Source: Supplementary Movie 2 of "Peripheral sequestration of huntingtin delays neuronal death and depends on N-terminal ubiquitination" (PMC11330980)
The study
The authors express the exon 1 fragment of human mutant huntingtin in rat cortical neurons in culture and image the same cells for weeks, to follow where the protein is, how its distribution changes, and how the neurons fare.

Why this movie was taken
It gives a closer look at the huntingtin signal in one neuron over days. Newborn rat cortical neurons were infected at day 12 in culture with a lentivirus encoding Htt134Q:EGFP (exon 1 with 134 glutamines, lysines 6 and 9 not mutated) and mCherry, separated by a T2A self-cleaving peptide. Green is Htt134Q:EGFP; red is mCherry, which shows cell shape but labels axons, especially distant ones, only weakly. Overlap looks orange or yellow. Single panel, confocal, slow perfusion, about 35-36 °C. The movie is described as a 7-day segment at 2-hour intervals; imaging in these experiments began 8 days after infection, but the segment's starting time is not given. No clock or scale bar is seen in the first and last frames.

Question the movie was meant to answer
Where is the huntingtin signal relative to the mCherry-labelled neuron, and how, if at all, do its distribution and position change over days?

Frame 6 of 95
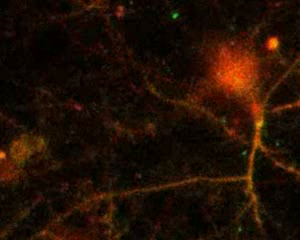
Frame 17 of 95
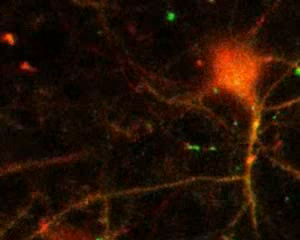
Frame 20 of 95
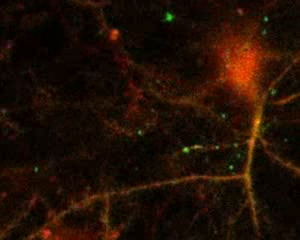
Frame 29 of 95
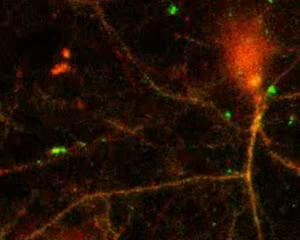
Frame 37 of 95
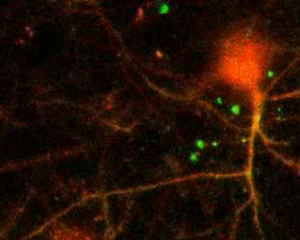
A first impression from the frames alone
Huntingtin gathers near the tip of a thin process and rides it out and back. Seen: a row of EGFP spots on a newly visible thin line becomes one bright body at the outer end. It briefly has short side projections, moves nearly three soma widths out by frame 30 with an mCherry thread behind it, then returns, after which the outer thread is not visible. Inference: an aggregate sits in or near a growth cone or axon tip and moves with extension and retraction. If so, huntingtin would be concentrating at a growing end, away from the soma, and the retraction could be a consequence of that load. Transport inside a fixed axon passing through focus remains possible.

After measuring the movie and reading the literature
Huntingtin clump may ride a nerve tip back
In one cultured neuron a bright clump of mutant huntingtin moved about three cell-body widths out and back, with a thin red thread mostly on its near side; one shorter, weaker example is in the paper's other movie, so two clumps in all behave as if they sat near the end of a growing and retracting nerve process.

The tests that would settle this finding (membrane or growth-cone label, minute-scale imaging, z-stacks, a short-polyglutamine control) cannot be run on these files. What follows rests on weak mCherry in two events.

The motion itself is real. From frame 15 a thin line with green spots appears left of the main dendrite. By frame 24 one body dominates, about twice as bright as the earlier spots; fusion is inferred. It jitters until frame 26, moves out in four steps to x=26 at frame 30, and returns step by step to park beside the dendrite. Travel is about 180 px; registration shift is at most 1.5 px.

The question is whether the neurite moves with it. In a kymograph, red contrast at 80-112 px along the path is -1.4 before, 11-28 at frames 27-34, and -3.0 at frames 37-40, after the body has returned. Red is stronger on the dendrite side in 18 of 20 frames, or 15 of 16 without those overlapping an older process. Nearby dendrites stay sharp, and Methods describe 12-plane stacks with autofocus. An evenly labelled fixed axon would not look like this.

Other measurements weaken it. A test that does not assume the direction calls the body two-sided in seven frames. Trailing EGFP spots supply part of the near-side signal; red without matching green is clearest at frames 27 and 31. At frames 29-32 the body lies on an older red process that continues past it, so no free end is shown there. The side projections occupy one frame.

Movie 1 has one shorter example, frames 62-71: soma-side red exceeds outer red in 9 of 10 frames but stands out clearly only at 63-64. It was the only one of eight paths there to show it, and at least two other moving bodies have no clear thread.

I favour an aggregate at or near the end of an extending and retracting neurite (about 0.55); transport along a fixed faint axon is the main rival (0.28). That huntingtin load causes retraction is untested and gains no support: the body was bright before its longest outward run.

The source's movie description already mentions puncta on seemingly elongating axons, and its text discusses axonal transport; Fig 3A shows another case, Fig 1 does not show it. I found no mention of tip position or reversal there or in nine searches of open abstracts. What is left as new is a two-event caution that some apparent aggregate transport may be movement of the neurite end.

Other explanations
1. Transport along a fixed faint axon (the paper's main reading), about 0.28. For: mCherry labels distal axons poorly; a red process extends beyond the body at f29-32; trailing EGFP spots; 7 two-sided frames. Against: mid-path red disappears behind the retreating body, and near-side bias holds in both travel directions. A bolus of mCherry and small aggregates moving with the body along a fixed axon is not excluded.
2. Process leaving focus, about 0.07. Against: Methods give 12 planes at 0.8 um with autofocus and nearby dendrites stay sharp. Whether this movie is a full projection is not stated.
3. EGFP bleed-through or motion smear making the thread, about 0.05. For: green matches red in some frames. Against: f31 at 15-45 px, red 20.0 versus green 1.0; f27 red dominates behind the body.
4. Carried by a microglial or other cell process, about 0.05. No such cell body is seen beside it; the paper's impermeable-ligand test argues against extracellular deposits.
5. Drift, splice or repeated frames: excluded for frames 15-38.

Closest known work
Nearest, opened: PMC11330980 (the source). Same: this very movie, aggregates moving along seemingly elongating axons. Left as new: position near the visible end, out-and-back travel with loss of the thread, and a weak second example in Movie 1.
PMC12448071 (opened, passages): loss of normal huntingtin alters growth-cone actin and shortens axons in mouse cortical neurons. Differs: full-length protein, loss of function, no exon-1 aggregate at a moving tip.
Abstracts only: PMC3705140 (growth-cone collapse with retraction or halt in NG108-15 cells; no aggregate), PMC6546251 (dystrophic bulbs from transport/microtubule imbalance in cortical neurons; no huntingtin), PMC3166080 and PMC4183653 (mutant huntingtin with abnormal neurites; no tip-riding aggregate in the abstract).
Nine searches, openly licensed titles and abstracts only; none described an aggregate moving out and back with a neurite end.

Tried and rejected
Automatic survey of red tails. Movie 2: 55 detections, 32 with a tail, 21 one-sided, 8 two-sided; all 8 two-sided detections (7 frames) belong to the tracked body or its immediate companion spots, which counts against a clean tip. Movie 1: 589 detections, 234 with a tail, 131 one-sided, 18 two-sided, but contaminated by the green microglial cell, soma edge and debris, so no frequency is drawn. Seven of 8 Movie 1 paths showed no moving thread end. Whether the thread starts at or crosses the main dendrite was not settled. The body does not lose fluorescence during retraction, so shedding is not seen. The first script failed on an import.

